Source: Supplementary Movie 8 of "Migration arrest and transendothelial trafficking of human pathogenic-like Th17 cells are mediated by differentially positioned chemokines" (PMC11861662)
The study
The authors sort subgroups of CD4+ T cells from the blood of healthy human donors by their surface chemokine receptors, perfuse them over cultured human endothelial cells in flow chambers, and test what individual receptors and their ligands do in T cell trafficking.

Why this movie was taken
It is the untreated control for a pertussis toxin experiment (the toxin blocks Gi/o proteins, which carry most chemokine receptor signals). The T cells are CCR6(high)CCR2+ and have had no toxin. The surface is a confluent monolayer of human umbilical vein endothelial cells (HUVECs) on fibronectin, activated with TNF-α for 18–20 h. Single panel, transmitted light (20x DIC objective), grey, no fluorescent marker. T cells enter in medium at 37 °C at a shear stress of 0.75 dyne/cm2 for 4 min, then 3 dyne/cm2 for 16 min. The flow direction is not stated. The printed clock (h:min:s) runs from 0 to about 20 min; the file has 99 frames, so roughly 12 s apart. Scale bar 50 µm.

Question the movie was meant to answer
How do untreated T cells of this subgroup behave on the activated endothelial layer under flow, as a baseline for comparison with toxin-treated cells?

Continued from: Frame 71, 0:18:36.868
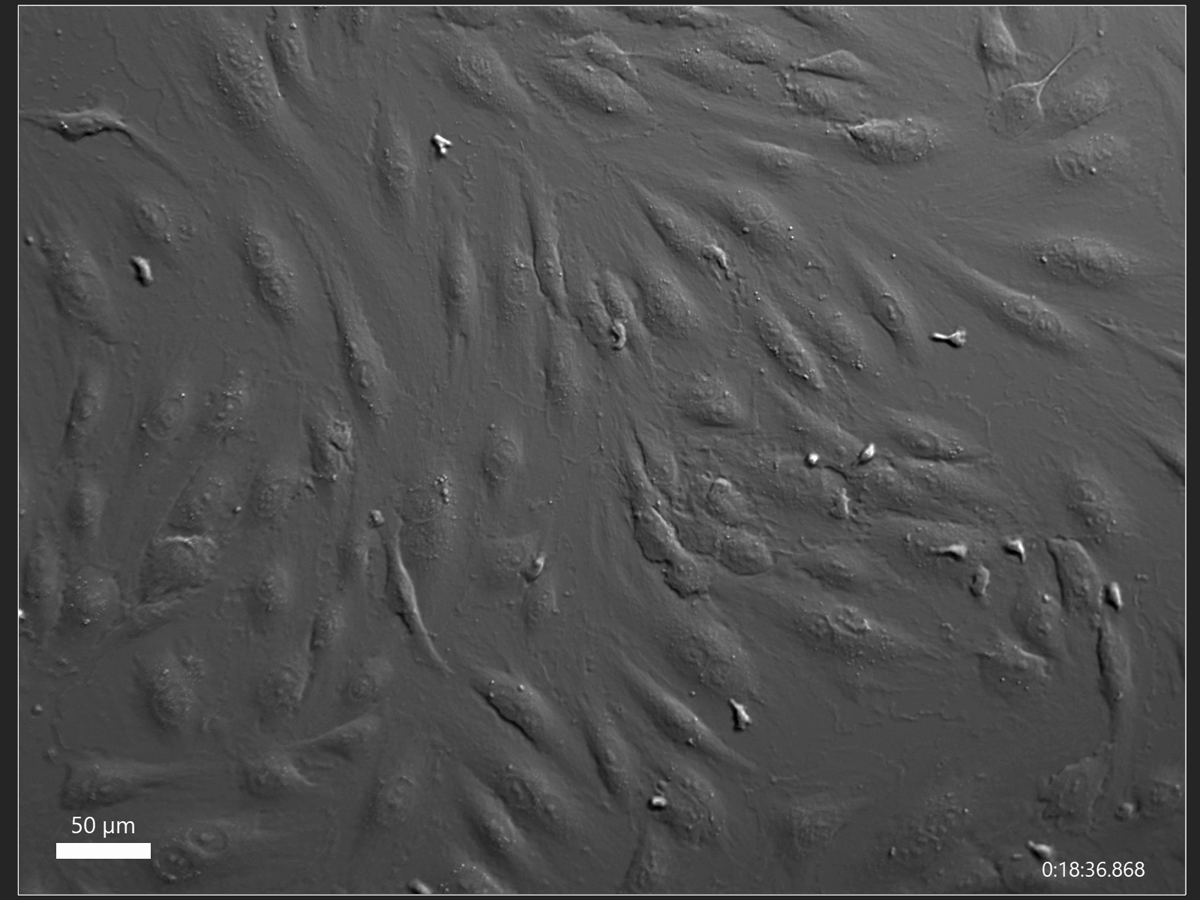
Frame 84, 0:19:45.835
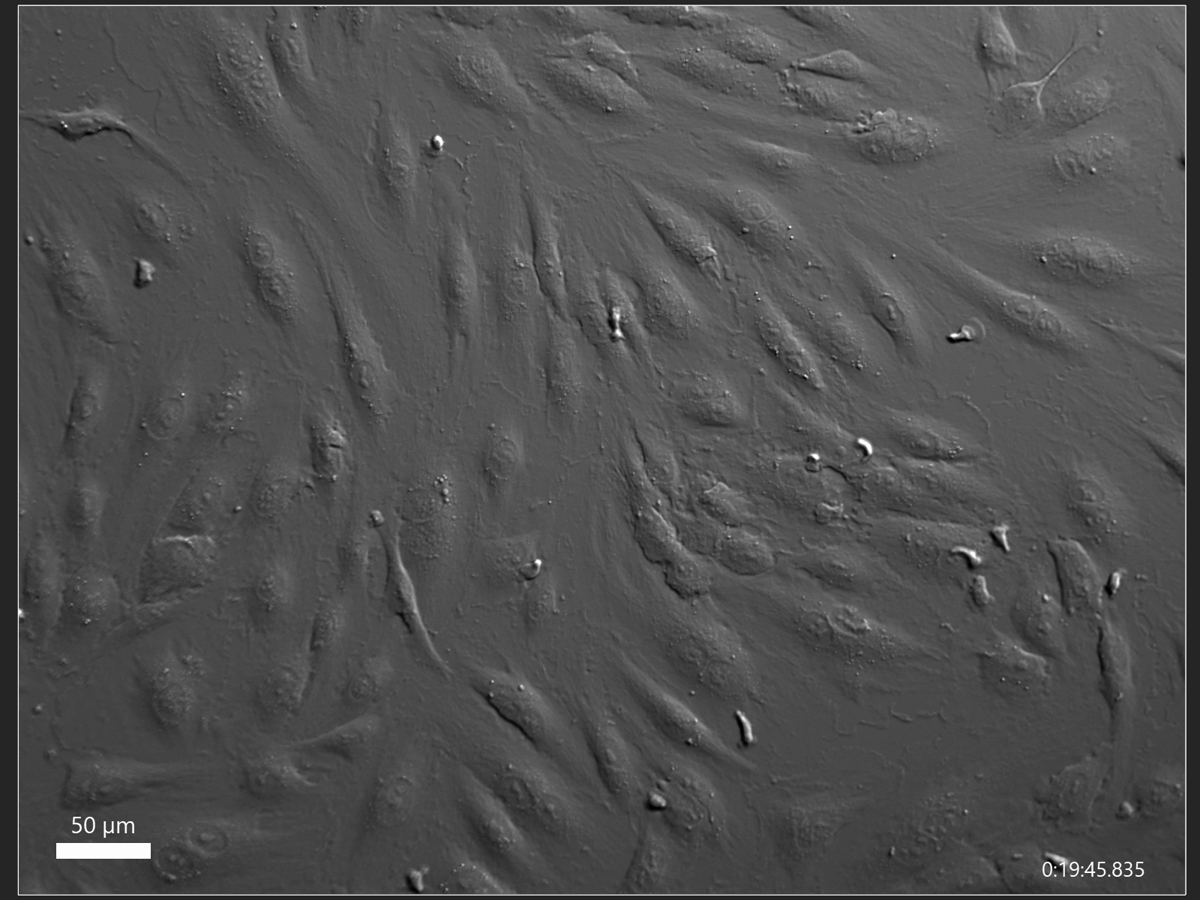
The T cells end the run attached, motile and still polarising, and another crossing may be starting. The rod right of centre gains a smooth, low, rounded lobe at one end from about 19:13. The lobe expands to roughly 10 µm while the refractile part, still joined to it, shortens from about 16 to 10 µm. That fits a leading lamella spreading beneath the endothelium and drawing the body after it, although a broad front on top remains possible. Much of the body has not followed, so crossing is not complete.

The cell near the right-hand endothelial edge has now stayed low for over nine minutes while still changing shape, which favours a position under the layer. The ring-like candidate between the upper-central endothelial cells instead regains a bright dumbbell form by 19:12, so it was probably only flattened on top.

Others bend, round up or crawl up to about 10 µm, with no clear detachment. As a baseline, then, untreated cells arrest firmly and crawl, and several probably cross, most clearly the one that sank beside the ridged endothelial cell.

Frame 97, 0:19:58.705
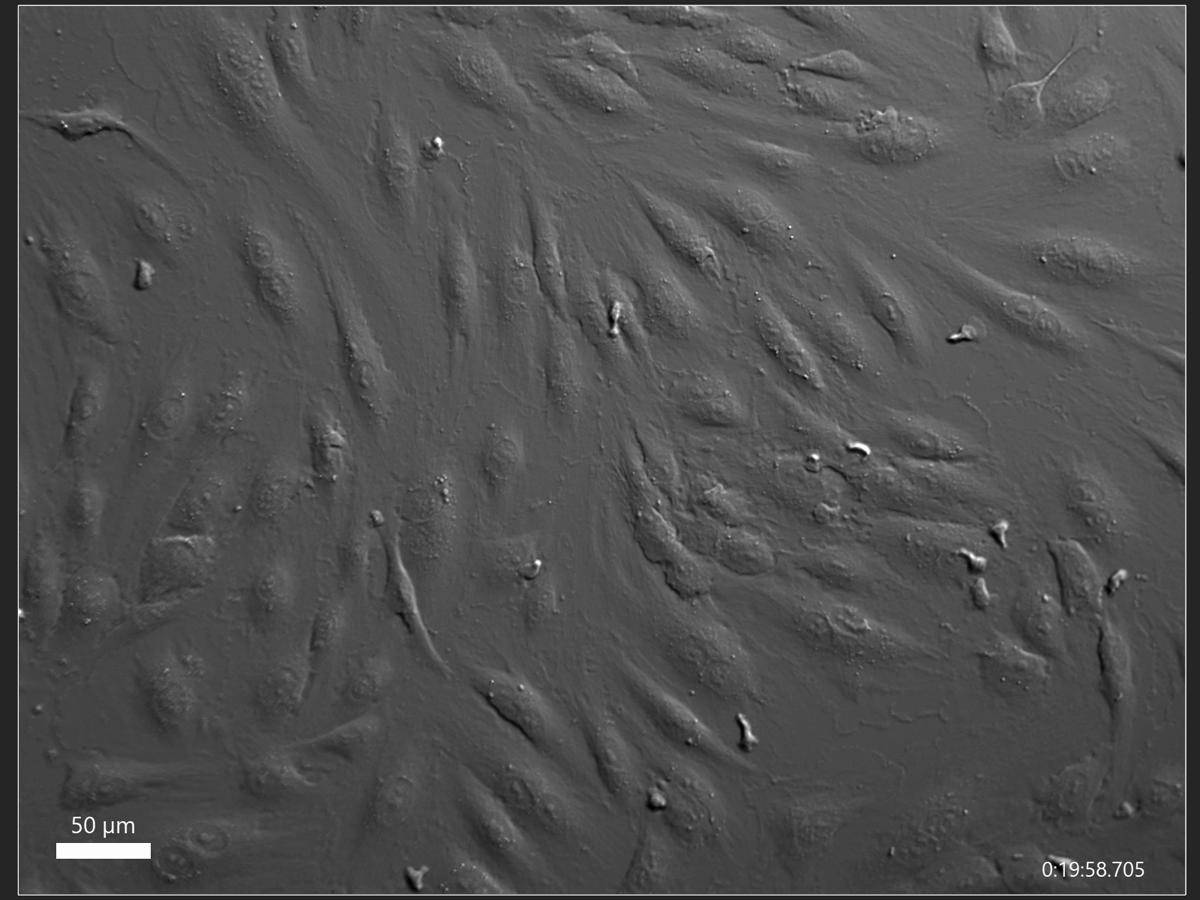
The attached T cells are firmly arrested and reshape through actin over about ten seconds or longer, while flow does not move them. None is lost or added in these 13 s. From 19:54.6 to 19:58.7 the cells barely change place or outline. Rolling at the roughly 2.6 µm/s estimated for an early cell would have covered about 10 µm in that time, so mature integrin bonds are probably carrying the load.

The remodelling shows between 19:45.8 and 19:54.6. The crescent cell on the central endothelium swings its long axis by roughly a quarter turn, almost in place. The bent cell near the right-hand endothelial edge gathers into a knobby form against its low neighbour, and the rod at lower centre gains a forked foot.

The low lobe on the rod right of centre stops advancing but does not pull back: its outer edge stays within about 1 µm and only loses contrast. Its refractile part keeps shrinking, by about a quarter. That still fits a lamella settling beneath the endothelium, but a lamella resting on top is not excluded.

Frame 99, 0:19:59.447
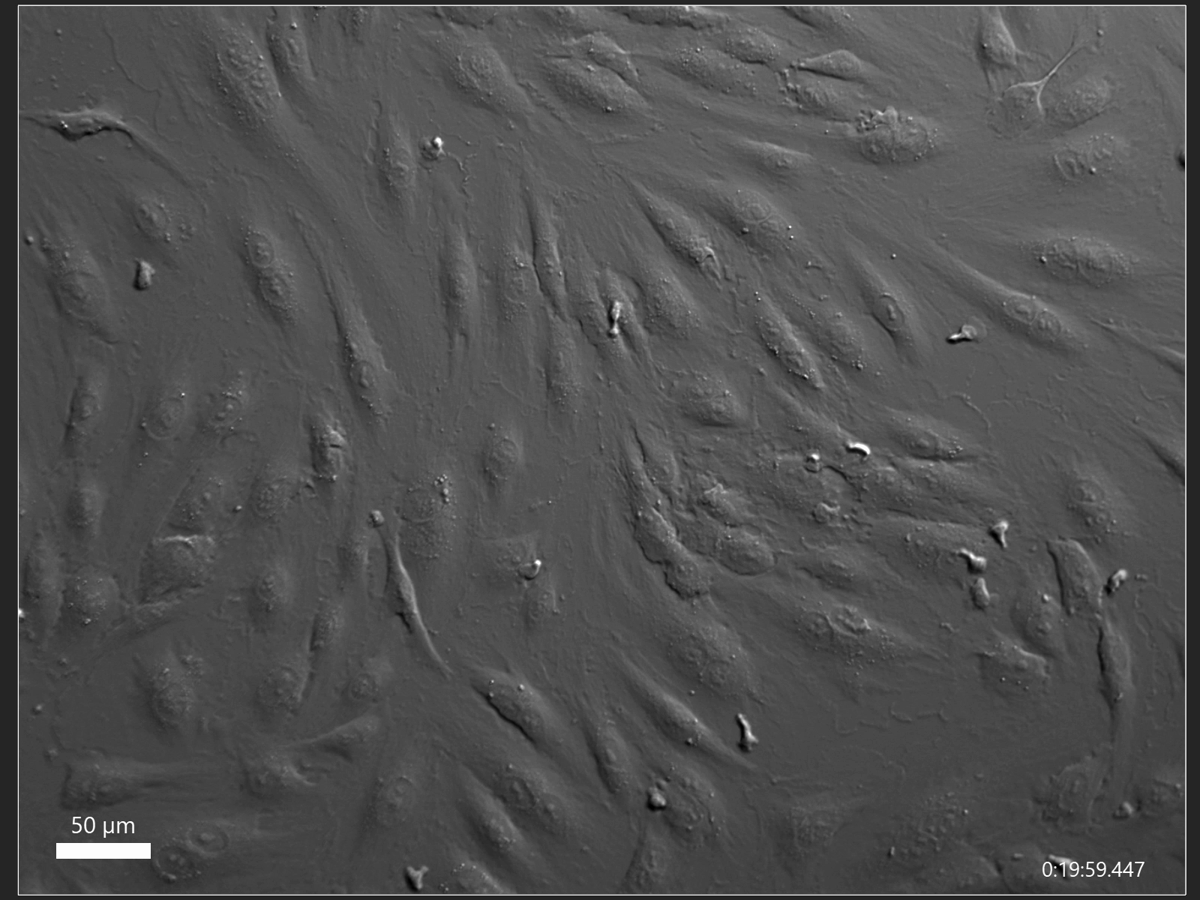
The T cells did not visibly change in this final 0.74 s. Every attached cell keeps its site and outline, including the crescent cell on the central endothelium and the fork-footed rod at lower centre, and the HUVECs are equally still. Crawling at the 10 µm/min or so seen earlier would carry a cell only about 0.1 µm in this time, too little to resolve, so the stillness does not mean that motility has stopped. Rolling at roughly 2.6 µm/s would have moved a cell nearly 2 µm, which should just be detectable, so the attached cells are probably still arrested on integrin bonds rather than rolling. No cell is seen passing in the flow, though so short a window says little about supply.

The low cells and the lobe on the rod right of centre also look the same. This untreated baseline therefore ends with several cells probably under the layer and one perhaps entering it, with depth inferred from lost refractility only.

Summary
TNF-α-activated endothelium captures T cells from flow. Chemokine signals, probably through Gi, then strengthen integrin adhesion so that cells arrest, polarise, crawl and, in some cases, probably cross.

The endothelium began without a clear attached T cell population (0:00). Cells passed as streaks near 0:34, and about fifteen were on the layer by 1:59, some still rolling or detaching. By 3:06 many arrested cells had become angular, and three crawled at about 10 µm/min. Attachment reached about 21 cells by 4:14–5:05.

A passing streak more than twice as long as earlier ones (6:29) fits the step to 3 dyne/cm2. Capture then almost stopped but adhesion held. I saw two abrupt losses, both of round cells (5:38 and 14:16), the second after an 11 µm slide downstream. The others repeatedly stretched, forked, rounded up and crawled to the end.

The clearest crossing was at the ridged endothelial cell: from 7:02 to 8:09 a refractile body emptied into a low body beside it, which then moved about 24 µm over the next 6.5 min, slower than the surface crawlers. Other cells turned low and did not rebound: one beside a nucleus left of centre (from about 7:30), one at the right-hand endothelial edge (from about 10:20) and one left of centre (16:00–18:05). A few merely flattened and recovered. The HUVEC layer showed no gross disruption.

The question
The movie largely answers the question. Untreated cells are captured quickly (0:34–4:14), arrest, hold through the higher shear (nearly all the same cells from 5:05 to 13:34), and polarise and crawl (3:06, 12:24–17:18). Crossing is well supported for at least one cell (7:02–8:09, then low and motile to 19:59) and likely for a few more, but depth is read only from lost refractility, so the exact number is uncertain. Rolling is poorly sampled at about 17 s per frame during capture. This movie alone cannot show that the steps need Gi, nor that they are specific to this subgroup. In the companion toxin-treated run, cells still tether, but most round cells present at 3:27 are gone by 9:41, which fits a need for Gi in firm arrest.

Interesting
1. Firm adhesion does not require stable polarity. Rods round up yet hold (5:55), and one central cell polarised only near 15:00. Integrin grip and actin polarity may have separate thresholds. I am confident of the behaviour, less so of the cause. Test: image an integrin-activation reporter with F-actin, and block LFA-1 or VLA-4 separately.

2. Low cells remain motile for many minutes. The one at the ridged cell moved at roughly 4 µm/min against about 10 for surface crawlers, matching the flattened, slower crawling described under other endothelium (PMC5810271). Confidence is high for the shape change, moderate for the level. Test: label T cells and VE-cadherin and take fast confocal z-stacks, which would also separate junctional from transcellular routes.

3. Crawling seems biased upstream. Captured or failing cells slid one way along the flow axis, presumably downstream, yet about nine of the tracked cells ended more than 10 µm the opposite way and only two or three the same way. CD4 T cells on HUVECs show an early, LFA-1-dependent upstream bias (PMC6527389). Confidence is moderate, since flow direction is inferred and tracks are few. Test: track many cells with known flow direction, block LFA-1, and map ICAM-1 and CCL2.

